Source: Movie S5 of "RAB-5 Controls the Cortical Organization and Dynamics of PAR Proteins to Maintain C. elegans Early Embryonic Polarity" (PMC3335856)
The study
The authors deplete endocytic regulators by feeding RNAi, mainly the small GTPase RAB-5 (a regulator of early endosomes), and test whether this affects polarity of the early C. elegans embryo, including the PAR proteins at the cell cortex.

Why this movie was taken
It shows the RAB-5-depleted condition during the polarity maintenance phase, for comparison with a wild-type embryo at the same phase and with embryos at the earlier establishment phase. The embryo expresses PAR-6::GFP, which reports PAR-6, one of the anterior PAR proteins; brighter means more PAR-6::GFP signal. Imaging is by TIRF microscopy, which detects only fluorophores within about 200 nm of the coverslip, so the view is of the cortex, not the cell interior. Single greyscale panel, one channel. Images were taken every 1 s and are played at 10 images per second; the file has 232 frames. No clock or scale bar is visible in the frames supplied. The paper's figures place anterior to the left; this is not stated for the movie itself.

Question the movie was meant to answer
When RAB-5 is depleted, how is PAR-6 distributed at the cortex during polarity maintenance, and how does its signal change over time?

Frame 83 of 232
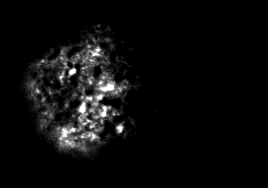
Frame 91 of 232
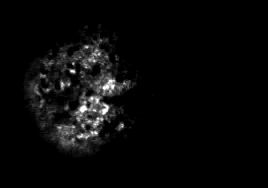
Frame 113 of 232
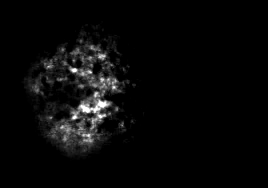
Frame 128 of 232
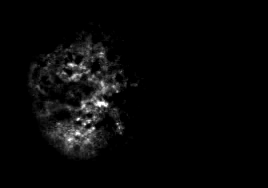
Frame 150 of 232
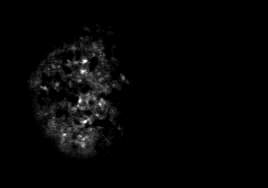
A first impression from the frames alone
One PAR-6-free gap drifts across the axis after about 85 s while cortex on the opposite flank stays nearly still. Seen: the upper gap keeps almost the same place up to about frame 83. What looks like the same gap then moves steadily toward the upper flank (frames 99, 113, 128, 150, 171, 191, 204), by eye about one-sixth of the image width. The elongated gap below moves the same way but much less. The recurring lower-flank cluster site (frames 185 to 231) does not follow. The notes looked for flow along the axis and called the gaps stationary, so this transverse movement is undescribed. Inference: unequal movement fits cortical stretching or shear, or surface curvature during partial rotation, better than stage drift. The start roughly coincides with the faster dimming, so one mechanical change (cortex relaxing, cell rolling or membrane lifting) could explain both. Known: C. elegans zygotes can show chiral cortical flow and whole-cortex rotation perpendicular to the axis around division. Whether RAB-5 depletion matters is unknown. Gap identity rests on sampled frames.

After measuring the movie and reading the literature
Embryo surface slides sideways, unevenly, during polarity maintenance
In one worm embryo lacking RAB-5, the patterned surface layer on one side of the front half slid sideways by roughly 5 micrometres in two minutes while the opposite side hardly moved, but one normal embryo slid sideways at about the same average speed, so the movement itself looks like ordinary surface or whole-cell rotation and its cause was not tested.

What cannot be shown comes first. One face of one embryo per condition does not prove rotation, the cause was not tested, and drift plus gradient together recurred in 0 of 5 other movies.

The movement itself is real. A PAR-6-free gap on the upper side of the anterior cortex can be followed through all 232 frames without closing. From about frame 85 to 205 it moves 24 pixels towards the upper flank, perhaps 5-6 um (inferred scale), then slips back slightly. The lower flank barely moves. Image velocimetry, which recovered a synthetic shear, shows sideways speed falling smoothly from top to bottom, and the gradient holds at three time lags.

This is not one wandering gap: 6 of 6 features still followed, and 43-44 of 45 windows, go the same way. Nor was the cortex still beforehand; it crept slowly the other way. Movement and faster dimming begin within roughly 10-45 s of each other depending on the measure, too loose to argue for one cause. Footprint edges move a few pixels inward, so the stage did not drift.

The wild-type PAR-6 maintenance movie is the key control. It moves in the same image direction at the same mean speed, with edges fixed to 1 pixel. Sideways movement therefore does not require RAB-5 loss. What differs is uniformity: the wild-type embryo moves nearly as one sheet. A gradient is present in 2 of 2 rab-5 maintenance movies, but also in part of wild-type dMoe, where the footprint is spreading. RAB-5 dependence of the gradient remains open.

The likeliest explanation is ordinary rotational movement of cortex or cell, made uneven by contact with the coverslip or by cortical deformation; rotation alone would not give the gradient. Rotational flow perpendicular to the long axis is published, 0.8 um/min uncompressed and up to 23 under compression (PMC6803361), and chiral flow reaches a few um/min (PMC4269833). Embryos here lay on poly-lysine over an agarose pad. Published rotation belongs to establishment or cytokinesis onset, so timing is a mismatch.

The source paper shows the gaps (Fig 3D) and their longer life (Fig 5B) but, in the passages and figures opened, not this movement. It is best taken as a new case of a known behaviour. Its main use is a caution: position-fixed kymographs can mistake moving cortex for turnover (inference).

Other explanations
1. Uneven adhesion or changing contact with coverslip or shell: one side held, the other slipping (about 0.25; may act with rotation and would explain the gradient). For: footprint narrows and dims meanwhile; gap slips back after 205; direction varies. Wild-type dMoe frames 0-100 has a gradient while its top edge spreads 9-11 px. Against: in the main movie the footprint narrows, opposite to the cortical stretch. Untested: no contact measurement.
2. Active cortical shear or stretch (about 0.12). For: dvy/dy positive, dvx/dx negative. Against: wild-type PAR-6 has similar dvx/dx (-0.66e-3/s). Untested: no myosin channel.
3. RAB-5-specific unevenness (about 0.1, overlaps 1 and 2). For: gradient in 2 of 2 rab-5 maintenance movies (main; dMoe 0.67 [0.50,0.85]) and not in wild-type PAR-6 (-0.09 [-0.49,0.31]). Against: wild-type dMoe 0.98 [0.42,1.63] early and 0.57 [-0.03,1.34] later; rab-5 establishment 0.19 [-0.54,1.00]. Needs several embryos; not testable here.
4. Stage drift (under 0.03): excluded by edges and unequal movement.
5. One gap closing and another opening (under 0.02): excluded.
6. In-plane turning (under 0.03): needs opposite-sign cross gradients; both are positive over 85-205 (0.36 and 0.28e-3/s).
7. Bleaching or display scaling: cannot move features.

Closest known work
NEAREST OPENED: PMC6803361 (passages opened): rotational cortical flow perpendicular to the zygote long axis, increased by compression. Same: cell, direction relative to axis, order of speed. Differs: NMY-2, cytokinesis onset, no RAB-5 depletion. Left as new: a PAR-6 view of sideways movement in movies labelled maintenance, and an uneven version in one RAB-5-depleted embryo.
PMC4269833 (passages opened): chiral counter-rotating flow during establishment, about -2.5 um/min posterior and 1 um/min anterior; cites Schonegg 2014 for later whole-cell rotation. Same: um/min sideways cortical movement. Differs: stage, marker; posterior not visible here.
PMC11194556 (passages opened): ring-driven rotation of the whole AB cell. Differs: two-cell stage.
PMC10238861 (abstract only): PAR proteins move with cortex, supporting PAR-6 texture as a tracer.
Schonegg 2014 and Singh and Pohl 2014: not found as open papers, known only by citation.

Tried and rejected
Rejected by test: stage drift in the main and the wild-type PAR-6 movie (edges), gap replacement, in-plane turning. Rejected claims: that only one gap moves (6 of 6 followed features move), that the cortex was still before 85 s, and that the drift needs RAB-5 loss (the wild-type PAR-6 movie drifts at equal speed). Lag-5 PIV gave lower speeds and is not used for distances; lags 8, 12 and 18 agree. The lower-hole track after 141 was discarded. Handedness was not inferred. A tight link to dimming was not upheld (breaks differ by up to 45 s).

